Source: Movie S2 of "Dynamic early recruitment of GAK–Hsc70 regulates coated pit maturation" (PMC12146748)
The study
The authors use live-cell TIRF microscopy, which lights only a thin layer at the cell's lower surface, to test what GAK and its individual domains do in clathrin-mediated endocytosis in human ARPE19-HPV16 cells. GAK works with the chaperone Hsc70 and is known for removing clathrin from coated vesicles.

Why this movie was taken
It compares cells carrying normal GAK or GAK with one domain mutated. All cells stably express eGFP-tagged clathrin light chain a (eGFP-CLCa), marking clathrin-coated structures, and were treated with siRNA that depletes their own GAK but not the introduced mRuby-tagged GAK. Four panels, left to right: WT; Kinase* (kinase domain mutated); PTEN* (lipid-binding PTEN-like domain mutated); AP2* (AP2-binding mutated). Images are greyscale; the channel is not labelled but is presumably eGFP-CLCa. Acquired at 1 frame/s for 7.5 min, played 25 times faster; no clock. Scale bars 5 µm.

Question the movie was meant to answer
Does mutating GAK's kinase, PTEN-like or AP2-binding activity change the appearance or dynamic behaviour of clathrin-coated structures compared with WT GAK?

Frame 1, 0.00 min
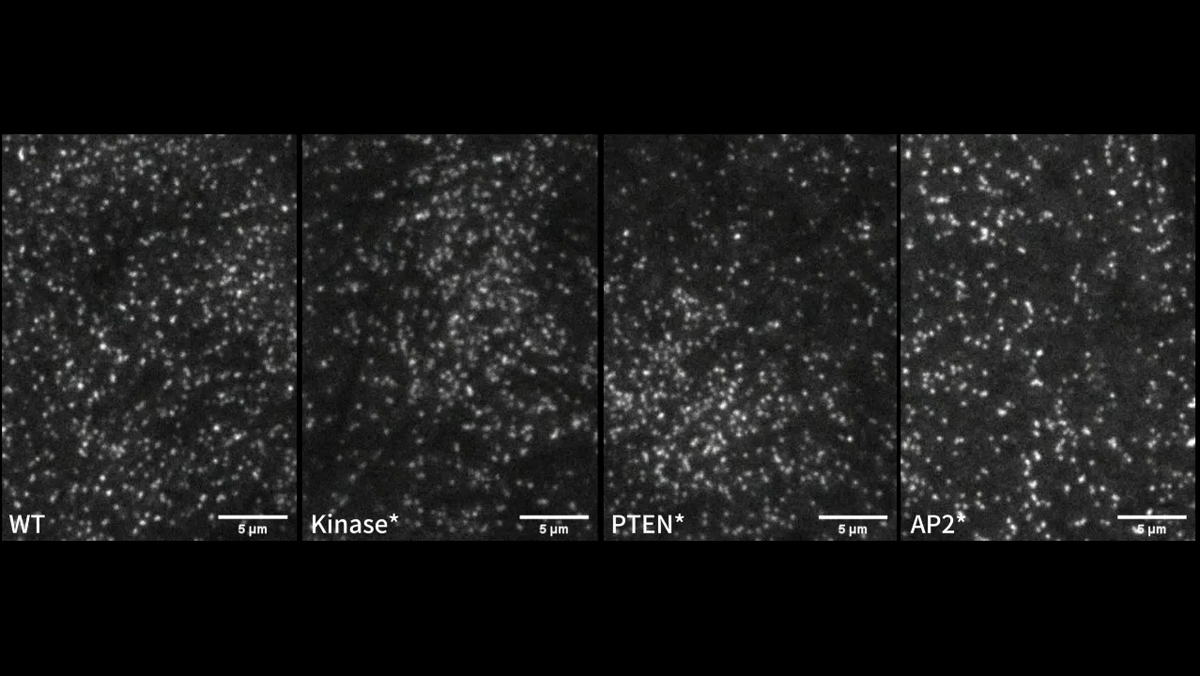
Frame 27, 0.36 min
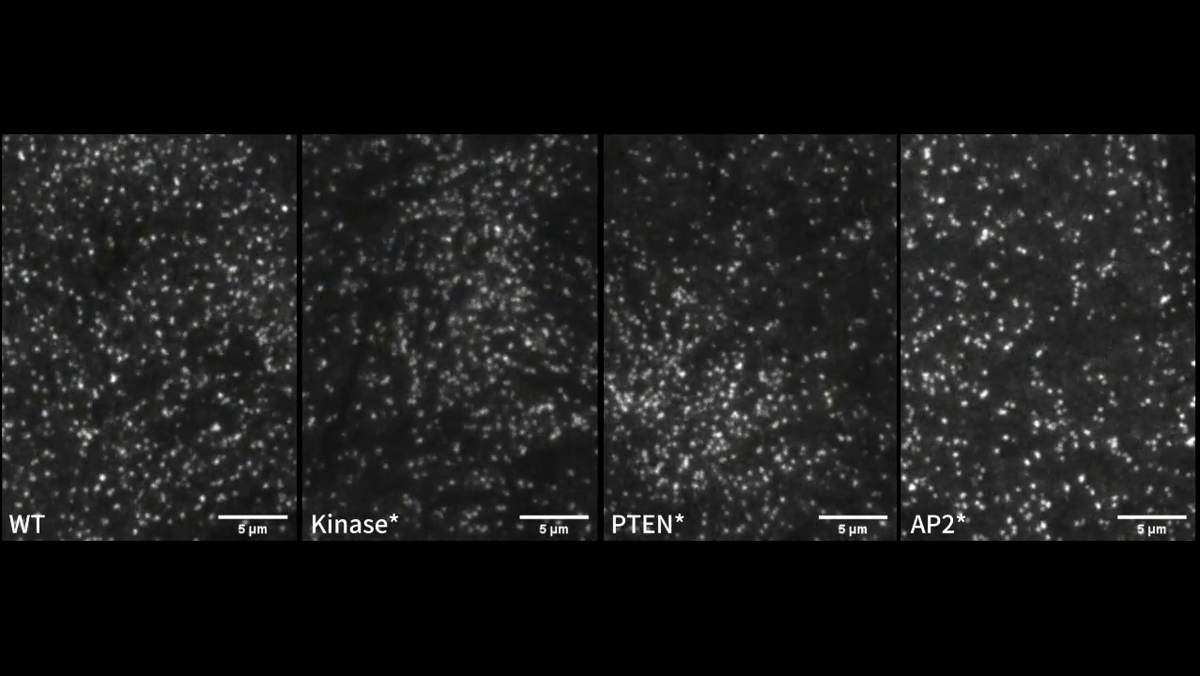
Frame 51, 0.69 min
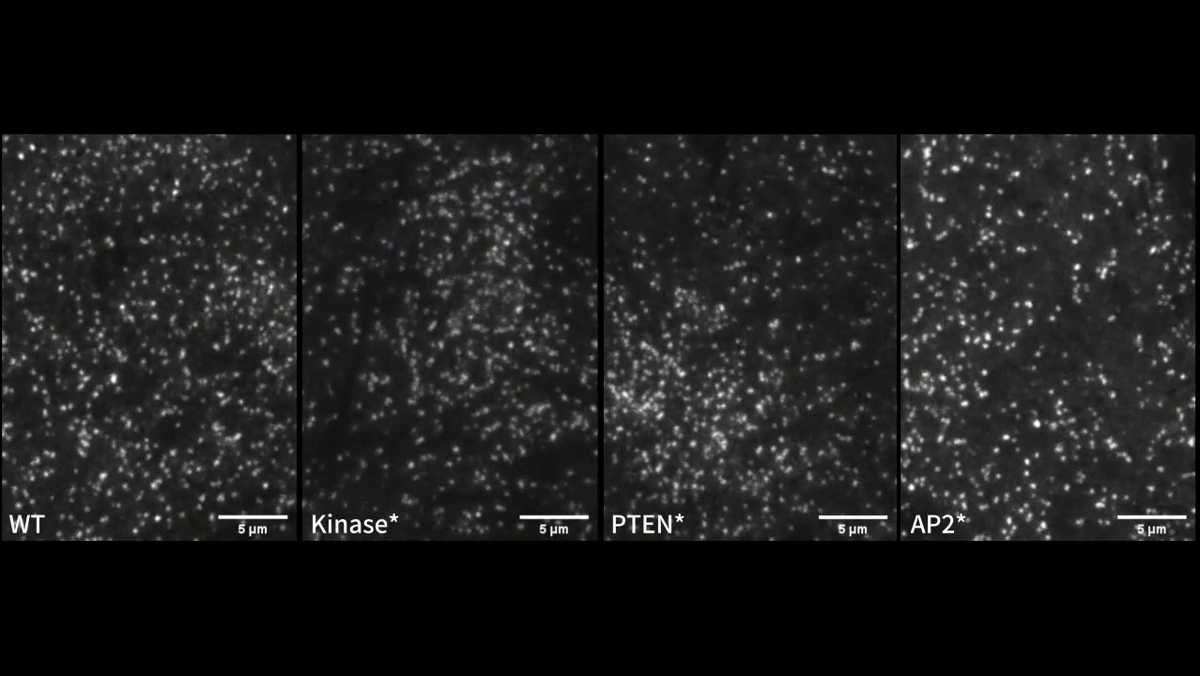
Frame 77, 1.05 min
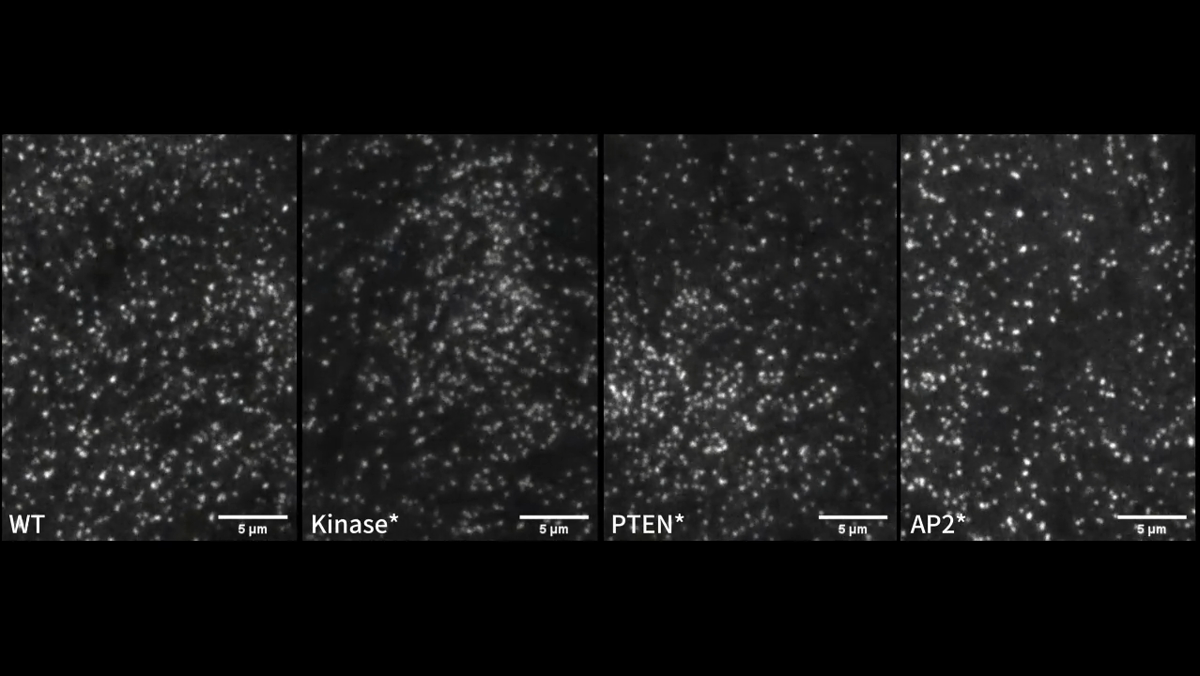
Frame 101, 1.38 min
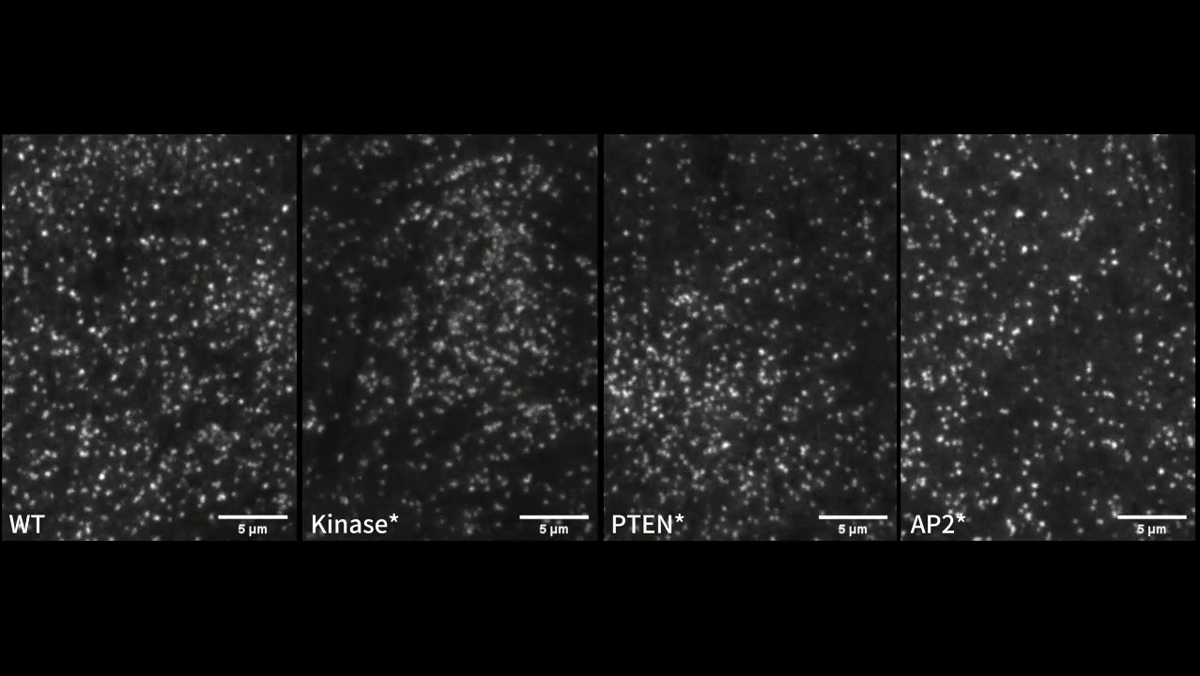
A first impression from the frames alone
One short diagonal track is reoccupied by clathrin through most of the movie and ends as a nearly continuous thin curved line. Frames show a diagonal row of puncta at the same place and with the same slant from 0 to about 1.8 min. It is there again at about 3.0-4.9 min, fades around 5.2-6 min, and is present again from about 6.8 min. At 1.3-1.4 min it is partly fused. By 7.3-7.4 min it looks like a thin, almost unbroken curved line, not round coats. The notes describe rows in Kinase* and PTEN* and one AP2* row that dissolves, but not an AP2* track reused with a constant orientation. Inference: a fixed linear structure (stress fibre edge, adhesion, collagen-like groove or membrane fold) may template coat assembly, or a clathrin-bearing tubular endosome may repeatedly lie against the membrane there. The late continuous form fits a tubule or extended lattice better than separate pits.

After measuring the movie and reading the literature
Neighbouring clathrin hot spots mistaken for one track
A diagonal row of clathrin spots in one cell really stays in place for most of the movie, but it is two long-lived spots joined late by a third, and a row this good turned up in all seven other cells tested and in about half of the shuffled versions of this cell.

The tests that would settle a template or tubule (actin, adhesion, matrix, AP2 or endosome labels) cannot be run on this one-channel movie. What can be tested is whether the row is one track, and whether it beats chance. It fails the first and does not pass the second.

Clathrin coats form, bud and vanish at the cell's lower surface, usually within a minute or so, and some sites are used repeatedly. The first reader saw one short diagonal row in one AP2* cell, apparently reused with a fixed slant and ending as a continuous line.

The row is real: 2.6 µm long, in the same place early and late, with drift of at most about 0.3 pixel. Occupancy peaks at 35-45° (0.57-0.59) and is 0.23-0.36 at angles well away; 0.5% of positions do as well at their best angle.

It is not one track. The kymograph shows separate bands. Two sites hold clathrin 97% and 99% of the time, the space between them only 30%, and the lower-right site is empty for about the first half. At 5.2-6 min the spots dim and scatter without emptying. The final 'line' is two objects with a dark gap, faintly bridged in a few frames. The lower one does lengthen, from 0.7 to 1.1-1.7 µm, while its width stays that of a round spot. Neighbouring unresolved coats explain this; a short extended lattice is not excluded.

The row was picked by eye, so the fair comparison is the best line anywhere. When the real data were cut into small tiles and shuffled, 21 of 40 shuffles held a line as good or better; at matched coverage so did 7 of 7 other cells, WT and siControl included. Against this, the real panel has 5 persistent lines where the shuffles have 0-4, a slight excess that may be real or come from duplicate peaks. Two earlier shuffles disagreed because both were miscalibrated. Nothing ties the row to the AP2* mutation.

The paper uses the movie only to show unchanged pit dynamics (Fig. 3A-G); I found no mention of rows in the text read, Figs 1, 3 and S4, or the SI text. Pits forming repeatedly at hot spots, and fluctuating plaques, are described by Saffarian and colleagues, and pits around plaques by Leyton-Puig and colleagues. Tubular lattices are known on collagen fibres, none of which is described here.

Verdict: seen, a stable row of long-lived clathrin sites in 1 cell; inferred, hot spots or small plaques of a known kind; untested, the cause. The template and tubule readings are not supported.

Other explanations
(1) Fixed linear template (stress fibre, adhesion edge, groove, fold): about 11%. For: stable place and angle; slight excess of lines over shuffles (5 against 0-4). Against: row not better than chance best line (21 of 40 shuffles); gap no better filled than 30% of positions, lower right empty for the first half. Deciding test, an actin, adhesion or matrix channel, cannot be run here.
(2) Clathrin-bearing tubular endosome: about 4%. For: late lengthening and curvature, faint bridge in frames 537-543. Against: two sites fixed for 7.5 min, beads, gap. Deciding test, an AP2 or endosome marker, cannot be run.
(3) Tubular clathrin/AP2 lattice on a fibre: about 1%. Known on collagen fibres; none described here and the form is not continuous.
(4) Drift, repeated frames or compression: about 1% for the row; limited resolution does produce the apparent continuity.

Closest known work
Nearest, opened: PMC2731173 (Saffarian 2009, passages): pits forming one after another at preferred sites on the adherent surface, and long-lived plaques of fluctuating intensity. Same: persistent, dimming and rebrightening sites. Differs: other cells, no rows. Left as new: only the geometry of one row, which chance can give.
Opened: PMC5511353 (Leyton-Puig 2017, passages): plaques as hubs with pits around them; little overlap with stress fibres in N-WASP knockdown cells. No rows.
Opened: PMC13522860 (review 2026, passages): tubular clathrin/AP2 lattices along collagen fibres; a continuous coat on a fibre, unlike this.
Abstract only: PMC10225744, PMC6148028: flat lattices linked to alpha-v-beta-5 adhesions.

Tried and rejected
Random line and angle comparison made the row look special; insufficient because the row was picked by eye from the whole panel. Two track shuffles were miscalibrated in opposite directions and replaced by the tile shuffle. Unmatched counts of lines in other panels (8-60 at or above 0.5) were replaced by coverage-matched counts (3-31), since most of the other panels are denser; the panel label, which scored as a line, was removed. One script failed on indexing and was rerun.

